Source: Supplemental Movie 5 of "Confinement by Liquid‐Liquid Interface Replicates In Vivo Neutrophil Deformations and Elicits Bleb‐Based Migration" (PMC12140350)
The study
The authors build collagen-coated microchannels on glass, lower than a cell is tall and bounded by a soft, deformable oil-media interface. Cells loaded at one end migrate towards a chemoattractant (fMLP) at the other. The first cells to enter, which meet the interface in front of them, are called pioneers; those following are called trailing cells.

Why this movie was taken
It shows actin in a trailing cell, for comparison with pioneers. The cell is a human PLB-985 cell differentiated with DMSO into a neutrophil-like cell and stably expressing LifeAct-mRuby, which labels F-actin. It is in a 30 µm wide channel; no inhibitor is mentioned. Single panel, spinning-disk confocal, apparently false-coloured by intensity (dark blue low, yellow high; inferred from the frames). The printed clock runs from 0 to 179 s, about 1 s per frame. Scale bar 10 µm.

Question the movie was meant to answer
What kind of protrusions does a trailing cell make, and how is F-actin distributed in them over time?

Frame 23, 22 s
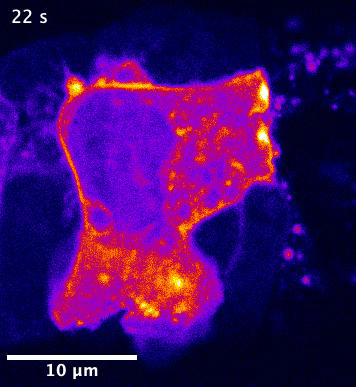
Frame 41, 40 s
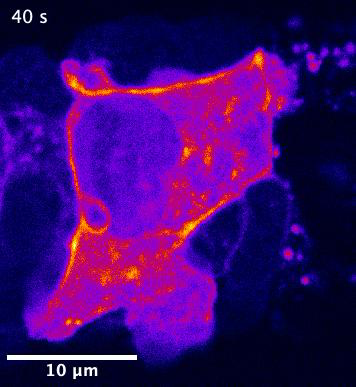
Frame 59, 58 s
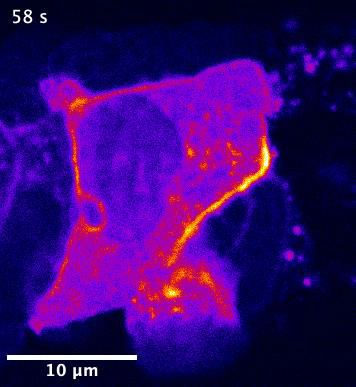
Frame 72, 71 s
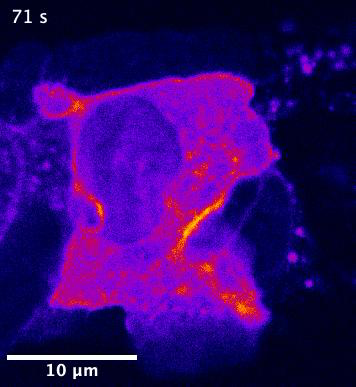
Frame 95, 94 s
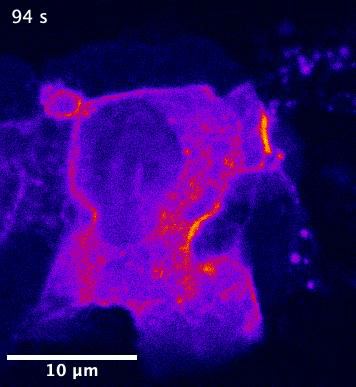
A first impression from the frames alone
Short-lived interior F-actin foci, including a transient loop of foci in the lobe, that could be load-bearing patches. Seen: the lobe makes a focus about 1 µm wide away from any edge. It appears near 20 s, peaks at about 26-30 s and is gone by 40 s. At 158-163 s several foci lie around a loop a few micrometres wide, joined by weaker arcs, and by 168-173 s one main focus remains. The arm's tip makes similar foci at 158-163 s. Established knowledge: in confined leukocytes, WASp-dependent actin patches push orthogonally against compressive load. Inference: here the load could be the soft interface overhead, so foci would report local vertical pushing rather than forward protrusion. Podosome-like structures, endocytic actin, an actin wave or contractile clusters are alternatives.

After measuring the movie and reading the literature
Short-lived actin spots inside a confined neutrophil-like cell
In one confined neutrophil-like cell, roughly one-micrometre actin spots appear and vanish inside its flat protrusions, mostly within 30 seconds; they look like actin patches already known from such cells, and nothing in the movie shows whether they push on the oil interface.

The load-bearing idea cannot be tested on this movie: one plane, no interface, no force. What can be checked is whether the spots exist and how they behave, in one cell.

A trailing neutrophil-like cell, squeezed under an oil interface, makes broad sheets, and inside them compact F-actin spots come and go. The one at 20-36 s grows to 1.0-1.5 µm, reaches about 2.4 times its surroundings, lies roughly 3 µm from any visible edge, and lasts about 17 s at half height. It is the brightest of many: lobe and arm show 14.0 spots per 100 µm2 against 4.0 over the nucleus, so some faint detections are background. Of 119 tracks, median duration is 10 s and 91% last under about 30 s. They return to the same places more often than jittered positions would (49% against 29%), though uneven density and split tracks were not controlled. The late loop is visible but does not stand out from the mesh of spots. Lobe and arm tip brighten together then, while nucleus and arm base do not: no lamp artefact, but a local thickness change is possible.

How they form is less certain. Near focus A signal rises without depletion around it, and flow at two events shows no gathering as they grow, which favours assembly in place. Against a simple spot, a 3 µm region brightens and dims with it. Durations resemble WASP puncta in HL-60 cells, lifetime about 14 s, overlapping Arp3 and enriched at collagen contacts, and these channels are collagen-coated. Ordinary WASP-type patches are the best reading, about 45%. Molecular identity and the substrate link are inferred; because the cell body barely moves, fixed-to-substrate cannot be separated from fixed-to-cell.

Known pushing actin is a central pool ahead of the nucleus. A later preprint from the same group, same cells and device, reports it in pioneers and leading-edge actin in followers, and in pioneers interface pressure is lowest over fronts. Small upward pushes are not excluded, so the answer is "cannot tell".

Similar brief puncta occur in the rear of the one pioneer in Movie 6, with a weaker control; Movies 4 and 7 cannot test it. Figure 6E shows interior actin in a trailing cell, but no passage retrieved describes it. Imaging collagen, WASP and the interface in z would decide.

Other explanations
1) Vertical load-bearing patches against the soft interface (first reader's inference), about 15%. For: compression-triggered central actin is established in dendritic cells under agarose (PMC12307229) and reported for PLB-985 pioneers in this device (PMC12889812); trailing cells are also confined in z. Against: the known structure is one central pool ahead of the nucleus; follower cells are reported to place actin at the leading edge under reduced confinement; interface pressure is lowest over fronts (about 200 against 1,370 Pa, read from Figure 4, pioneer cells). Untested here: no z, no interface signal.
2) Changing thickness or height of a thin protrusion carrying actin through the optical section, about 18%. For: the 3-4 µm discs around focus A rise and fall with it; lobe and arm tip pulse together. Against: 2.4-fold contrast in a 1 µm spot needs local enrichment, so this may add to the pulses rather than make every focus.
3) Actomyosin contraction gathering actin, about 12%. For: during the late pulse lobe area falls about 10% (78 to 69 µm2) while mean signal rises. Against: no inward flow as foci grow (2 events); inward values at fading are what loss in place would also give.
4) Excitable waves, oscillating foci or a rosette, about 7%. For: two pulses at one site; the loop. Against: no clear period, no clear travelling front, loop not above the mesh elsewhere.
5) Endocytic actin or podosomes, about 3%: focus A is larger than an endocytic site and the durations are short for podosomes (established knowledge).

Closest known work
Nearest: PMC8719638 (opened in passages). HL-60 cells: endogenous WASP puncta, stationary, mean lifetime 14.3 s (front) and 10.6 s (second population), non-clathrin, overlapping Arp3, formed at inward membrane curvature and collagen contacts. Same: neutrophil-like cell, lifetime range, interior position. Different: WASP by TIRF, not LifeAct under a liquid interface. Left as new: only LifeAct foci of this duration in one trailing PLB-985 cell under such an interface.
PMC12889812 (opened in passages; later preprint, same device and LifeAct-mRuby PLB-985 cells): central Cdc42/WASP actin network with expansile force in zebrafish neutrophils; pioneers show a similar network, followers have leading-edge actin. Different: a central network, not brief foci in a trailing cell's protrusions.
PMC12307229 (opened in passages): dendritic cells; one central actin pool pushes outward under compression.
PMC8751638 (Gaertner, WASp actin patches): not in the open collection, not tested against. PMC4758609, PMC3206032, PMC5708734: abstracts only.

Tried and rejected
Whole-cell brightness pulse at 155-170 s: nucleus and arm base do not pulse. Common focus shift: fixed debris does not change together, which does not exclude a local height change. Bleaching, repeated frames, saturation: do not explain the foci. Convergent flow as the maker of foci: not seen in 2 events although synthetic 5% convergence was detected; the method mixes motion with brightness change (growth in place +1.1; random places -0.1 +/- 0.9 µm/min), so values of +2.6 and -7.1 are not read as motion. Loop as a distinct structure: not above the rest. Periodic oscillation: no clear repeat. Correlation of lobe foci with area (rho -0.42) and area change (rho +0.52): not used, autocorrelated. First whole-cell tracking pass mixed in cortex and nuclear edge and had nuclear-box maxima up to 54; replaced by lobe-and-arm runs. A control for uneven density or split tracks in the return test was not run.

